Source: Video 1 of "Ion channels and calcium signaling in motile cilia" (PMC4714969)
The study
The authors grow ependymal cells (the cells lining the brain ventricles) from newborn mice in primary culture. They patch clamp single cilia, measure calcium in them, and ask whether voltage-gated calcium channels affect how cilia behave.

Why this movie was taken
Patch clamp recordings were made from cells carrying only one or a few cilia, so the authors needed to characterise the cilia of such sparsely ciliated cells. Cells were grown on gridded dishes (50 µm grid) so that a cell filmed live could be found again after fixation and stained for Spag6, a protein associated with the central pair of microtubules; that staining is not in this movie. The cultures come from Arl13b-EGFP transgenic mice, so green should be Arl13b-EGFP, which labels cilia; the caption does not restate the label, and brightness varies between cells. Single panel, no drug treatment mentioned. Frames are 0.065 s apart, with the clock running from 0.000 to 6.045 s, played in real time. Scale bar 5 µm.

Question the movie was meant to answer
How do the labelled cilia of a sparsely ciliated cell behave over a few seconds, before the same cell is fixed and stained?

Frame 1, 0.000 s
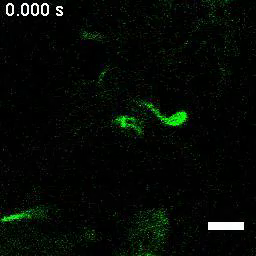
An ependymal cell in culture carries only a few cilia here, instead of the dense tuft that normally moves cerebrospinal fluid along the ventricle wall. Arl13b is a lipid-anchored GTPase of the ciliary membrane, so the EGFP fusion should outline each cilium and leave the cell body nearly dark, as it is here. In motile cilia generally, ATP-driven dyneins slide the outer microtubule doublets of the axoneme, and the structure's linkages turn sliding into bending. A central pair, where Spag6 sits, helps regulate which dyneins act. A sparse cell might instead bear immotile cilia, and the label cannot tell the two apart, so the movie tests whether these ones move before Spag6 is stained.

At time zero, the brightest cilium, or small group, spans roughly 7 µm as a thin, curved shaft joined to a thick, intense end about 3 µm long. That end could be several cilia lying together, a shaft folded or pointing along the optical axis, or a membrane swelling. Beside it, a dimmer forked signal is probably two or more cilia, though one moving during the scan could look similar. The curvature is compatible with an active bend, but a single frame cannot establish beating. Fainter cilia-like signals lie farther off, perhaps on neighbouring cells or out of focus.

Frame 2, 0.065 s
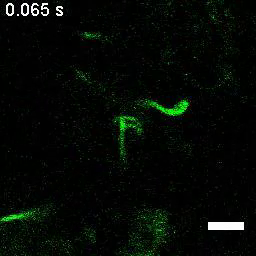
The cell's cilia are moving on their own, most simply explained by dyneins driving the axonemes. Within 65 ms the brightest cilium, or bundle, shifts its bend about 1.5 µm sideways and its thick end opens into a narrower, smoothly curved shaft. That argues against a fixed membrane swelling; the earlier thickness was more likely a fold, a tilt or movement during the scan.

In the neighbouring group, a straight shaft about 6 µm long now extends from the fork's junction, while the fork's arms stay nearly in place. A cilium this long cannot have grown so fast, so it probably swung into the focal plane. A fainter cilium beyond them also appears to have swung to a new angle, unless a second one has come into view. Another bright cilium far from this group barely changes, so stage drift cannot explain the motion. Two frames show motility but not a rhythm, and ependymal cilia elsewhere can beat fast enough to complete a cycle between frames.

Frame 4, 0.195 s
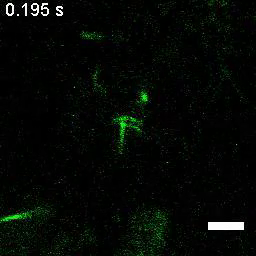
At least one cilium is now beating back and forth rather than drifting. The straight shaft leaves the junction of the fork, with only a short stub on the opposite side at 0.130 s, and is back near its earlier angle at 0.195 s, though only about 4 µm is in focus. With its absence at time zero, it appears in every second frame. That fits dynein-driven bending that reverses each cycle, at roughly 8 Hz or a faster rate that this sampling would disguise.

The brightest cilium has collapsed to a compact spot near its former thin end, and stays there for both frames. Its membrane cannot have been resorbed so fast, so the cilium probably stands along the optical axis, seen near-end-on close to its base. While it holds there, the shaft swings, so the two are not in step. The faint cilium beyond reappears in a new curve, probably beating too. The fork's arms and the distant bright cilium barely move, so they may be immotile.

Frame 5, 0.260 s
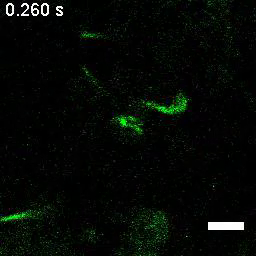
The brightest cilium has swung back into the focal plane, as a beating axoneme would, with its full length intact. It went from a compact spot to a curved shaft about 8 µm along its length in 65 ms, far too fast for growth, so the end-on reading of that spot now looks stronger. Its thin end lies within 1 µm of the spot and is probably near the base. The far third hooks sharply, perhaps a dynein-driven bend travelling toward the tip.

In the fork group, the straight shaft is gone again and a bright point remains at the junction, probably its base seen near-end-on. It has now alternated across five frames, fitting about 8 Hz, or about 23 Hz undersampled. The faint cilium beyond straightens, its far end swinging about 2 µm while the end nearer the fork stays put, which supports beating from an anchored base. The fork's arms and the distant bright cilium still barely move.

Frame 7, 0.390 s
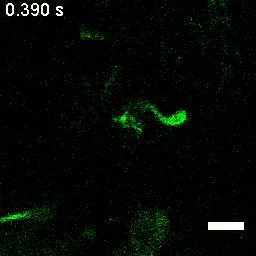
The brightest cilium has returned to nearly the posture it had at time zero, a thin curved shaft with a thick end, as expected if its axoneme repeats a bending cycle. Its hooked far part dropped 2 µm or so by 0.325 s and then stayed nearly still to 0.390 s, while the thin end stayed within about 0.5 µm, supporting a base there. The thick end is probably shaft folded or tilted through the focal plane. Near-stillness could be a real pause, or sampling close to the beat period.

The faint cilium beyond the fork shows the clearest beat: its free end swings to the opposite side, through roughly 65–80°, while the end nearer the fork stays anchored.

The straight shaft did not return clearly at 0.325 s; only a faint haze rises from the junction, and by 0.390 s a faint arc bridges it to the brightest cilium, perhaps the same shaft swung to its opposite side. This breaks the strict alternation, so my earlier beat-rate estimates are insecure. The fork's outer arm keeps its place while the junction changes around it, so that arm may be immotile.

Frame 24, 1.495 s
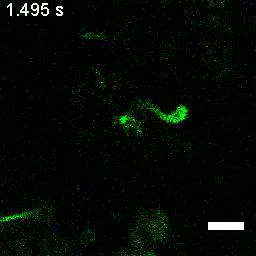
Beating persists in these cilia with no visible change of state: their anchor points hold and each returns to familiar postures, as sustained dynein activity would produce. The brightest cilium stands near-end-on at 0.520–0.585, 0.910–1.040 and 1.300–1.365 s, and recovers its full curved length after each pass. The last pass repeats the earlier order: a high hook at 1.105 s, a lower curve with a thick end, then collapse to a spot near its thin end by 1.365 s. By 1.430 s it lies partly back in the focal plane, and at 1.495 s it is fully curved again. Passes recur about every 0.39 s on average, as at the start, so the slow curved phase is probably part of the cycle and not a chance pause. The true beat could still be faster, about 13 or 18 Hz, disguised by sampling; mouse ependymal cilia in brain slices average about 11 Hz (PMC2791093), too fast to follow here.

The straight shaft extends at 0.650, 0.910, 1.170 and 1.430 s, reaching about 7 µm, so its appearances are now about 0.26 s apart and the simple alternation has not held. The faint cilium flips sides on most frames, so the cilia show no common apparent rhythm. The fork's arms shift little, and the distant bright cilium still looks immotile.

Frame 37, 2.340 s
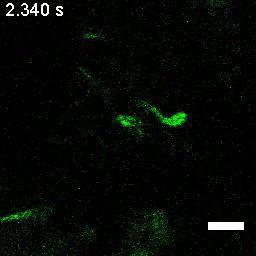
The cilia keep beating with no visible change of state, so dynein drive, ATP supply and basal anchoring appear stable over these 0.85 s. The brightest cilium stands near-end-on at 1.625–1.755 s and again at 2.080 s, about 0.39 s apart. The second pass adds a step: its axoneme straightens and lifts at 2.015 s before turning end-on near its base. It is partly back at 2.145 s, then holds the curved, thick-ended posture for three frames. Quick passage and slow curve may be two unequal phases of the beat, but a faster beat could be aliased, which might also reverse the apparent order.

The straight shaft reaches its full 7 µm or so at 1.625 and 1.690 s, tilting slightly between the two frames while the brightest cilium is end-on. It returns only once more, at 2.275 s, when about 5 µm is in focus and the brightest cilium is curved. The faint cilium switches sides on most frames, with occasional longer stays. Their lack of shared timing probably reflects weak fluid coupling between so few cilia, although sampling could hide a fixed phase relation. The fork's outer arm and the distant bright cilium hold their places, so those may be immotile.

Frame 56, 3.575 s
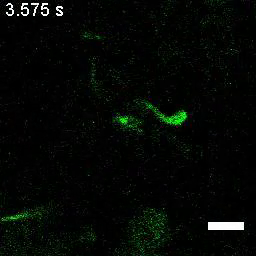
The cilia go on beating with the same waveforms and anchor points, so nothing over this further 1.2 s suggests fatigue, but the brightest cilium's passes are less evenly spaced. It is near-end-on at 2.470 s, fully curved at 2.600 s, only partly in focus at 2.665 s, curved again at 2.730–2.795 s, then near-end-on for three frames from 2.860 s. That extra partial dip could be a real irregularity in the beat, or a small timing change magnified by sampling. The familiar order then returns: the axoneme straightens and lifts (3.315 s), turns end-on (3.380 s), hooks back into the focal plane (3.445 s) and settles into the slow curve. Its posture at 3.575 s nearly overlies that at 2.340 s. Aliasing still leaves the true rate open.

The straight shaft reaches its greatest length, about 7.5–8 µm, at 2.405, 2.665 and 3.120 s, so its swing has not weakened. At 3.185 s a faint arc rises from the opposite side of the same junction, perhaps the other extreme of its swing. Only short lengths come into focus at 3.380 and 3.510 s. The faint cilium still switches sides out of step, and the distant bright cilium stays put. Motility therefore appears to differ between cilia, which the later Spag6 staining could help explain.

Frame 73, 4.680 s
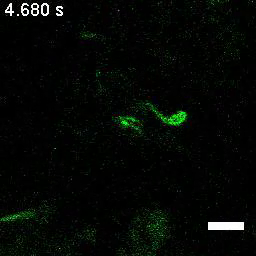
The cilia keep beating from the same anchor points for the first 0.33 s of this interval, after which the footage adds nothing new. The brightest axoneme lifts from its low curve at 3.640 s, stands near-end-on close to its base at 3.705 s, is partly back in focus at 3.770 s, curves at 3.835 s and settles low again at 3.900 s. That pass is slightly shorter than the average 0.39 s but uses the same sequence of postures, so dynein drive appears unchanged. The straight shaft extends about 6 µm at 3.770 s, with the faint cilium on its outer side.

From 3.965 s the four images of 3.705–3.900 s recur every 0.26 s. The fine background speckle returns with the cilia, which no beating axoneme could cause, and the distant cilium's steady bleaching stops at the same moment. The exact 0.26 s cycle, and the apparent common schedule of all three cilia, therefore say nothing about beat rate or coupling. Beating probably continued in the cell, but it is not recorded here. The distant bright cilium shows no bending up to 3.900 s.

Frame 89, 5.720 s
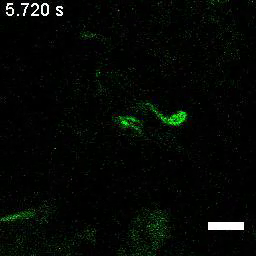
These frames give no new evidence about the cilia, because the same four images still repeat every 0.26 s. The brightest cilium, the fork and the faint cilium all match their state at 4.680 s, and so does the fine background speckle. A beating axoneme can revisit a posture, but random detector noise should not recur with it. Sustained motility is therefore supported by the footage up to 3.900 s, the last image that is not a repeat.

The repeated set still shows one plausible pass: the brightest axoneme goes from its low curve to near-end-on, lifts while the straight shaft extends about 6 µm, then curves and lowers again. Only the order from near-end-on to low curve was recorded in sequence here; the jump back from low curve to near-end-on is the join between repeats. Dynein-driven bending remains the simplest explanation, with the true beat rate unresolved. The distant bright cilium is no better established as immotile.

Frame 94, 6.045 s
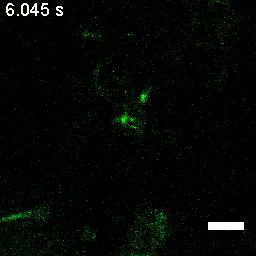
The cilia give no new information at the end of the movie. The brightest axoneme's turn from its low curve (5.980 s) to near-end-on (6.045 s) duplicates the step from 5.720 to 5.785 s, including the background speckle, so these are repeated images and not another beat.

Taken as a whole, the movie shows that a sparsely ciliated ependymal cell can carry motile cilia. At least three swing through large angles from fixed anchor points, and the brightest bends and recovers its full length within a frame or two, as dynein-driven axonemes would. The beat rate and any coordination between cilia remain unresolved at 65 ms sampling.

The distant bright cilium never visibly bends, so it may be immotile or a different type, such as a primary cilium. Arl13b-EGFP cannot distinguish these. The later Spag6 staining could show whether the moving cilia carry central-pair protein and whether the still one lacks it.

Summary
Arl13b-EGFP marks the membranes of a few cilia, at least three of which swing from fixed anchor points. In motile cilia generally, dyneins slide microtubule doublets and axonemal linkages turn the sliding into bends; that machinery is inferred here, not seen.

The brightest cilium, or bundle, lies in a low curve at 0.000 s, shrinks to a spot by 0.130 s, probably standing end-on, and recovers its full length with a distal hook by 0.260 s. It repeats this about every six frames (0.39 s) until 3.9 s, usually appearing high before settling low, with five to seven frames between passes and an extra partial dip at 2.665 s. The straight shaft in the fork group extends up to 8 µm and most often recurs near 4 Hz; the faint cilium beyond switches sides on most frames. The distant bright cilium never visibly bends, and the fork's outer arm holds its place.

Nothing suggests fatigue or a lasting change of waveform by 3.9 s. From 3.965 s the four images of 3.705–3.900 s repeat every 0.26 s, so 4.680, 5.720 and 6.045 s add no independent evidence.

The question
The movie answers this partly. It shows clearly that sparse labelled cilia can be motile: they bend actively, recover their length and keep their anchors, as in 0.065–0.260, 1.365–1.495 and 3.380–3.575 s. Passive drift is unlikely because the distant cilium stays put. In the paper's side-view movie, cilia treated with metavanadate to stop movement hold their postures for about 10 s, which fits an active motor here.

Beat rate remains open. Sampling every 65 ms cannot follow beats above 7.7 Hz, and mouse ependymal cilia in brain slices average about 11 Hz (PMC2791093). The brightest cilium's apparent 2.6 Hz could be real or could disguise about 13 or 18 Hz. The three cilia show different apparent rates, but stroke direction and coordination are unresolved. The cell body is not clearly outlined, so I cannot assign every cilium to one cell or count them securely. Behaviour after 3.9 s is not documented, and central-pair content needs the Spag6 staining.

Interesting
1. The distant bright cilium stays still while others beat. It could be a primary cilium, an immature motile one, or one stuck to the surface. The stillness of its visible part through 3.9 s is fairly secure, but it runs out of the field and its identity is unknown. Staining it for Spag6 and dynein arms, with high-speed imaging, would test this. Spag6 alone may not settle it: tracheal cilia of Spag6-deficient mice still beat, more slowly (PMC4204823).

2. The brightest cilium's passes recur after five to seven frames, not at a fixed interval, with one extra partial dip. Its beat may vary from cycle to cycle, as a lone cilium with few neighbours to entrain it might, but aliasing can magnify a tiny change. Confidence is low. Imaging at 200 Hz or more, comparing sparse with densely ciliated cells, would test this.

3. The brightest cilium's far part often looks thicker and brighter than its near part. It opens into a narrower hook at 0.260 s, so a fixed swelling is unlikely; a tilted shaft or several cilia beating together is more plausible. Confidence is moderate. Fast volumetric imaging, then counting basal bodies in the fixed cell, would separate these.

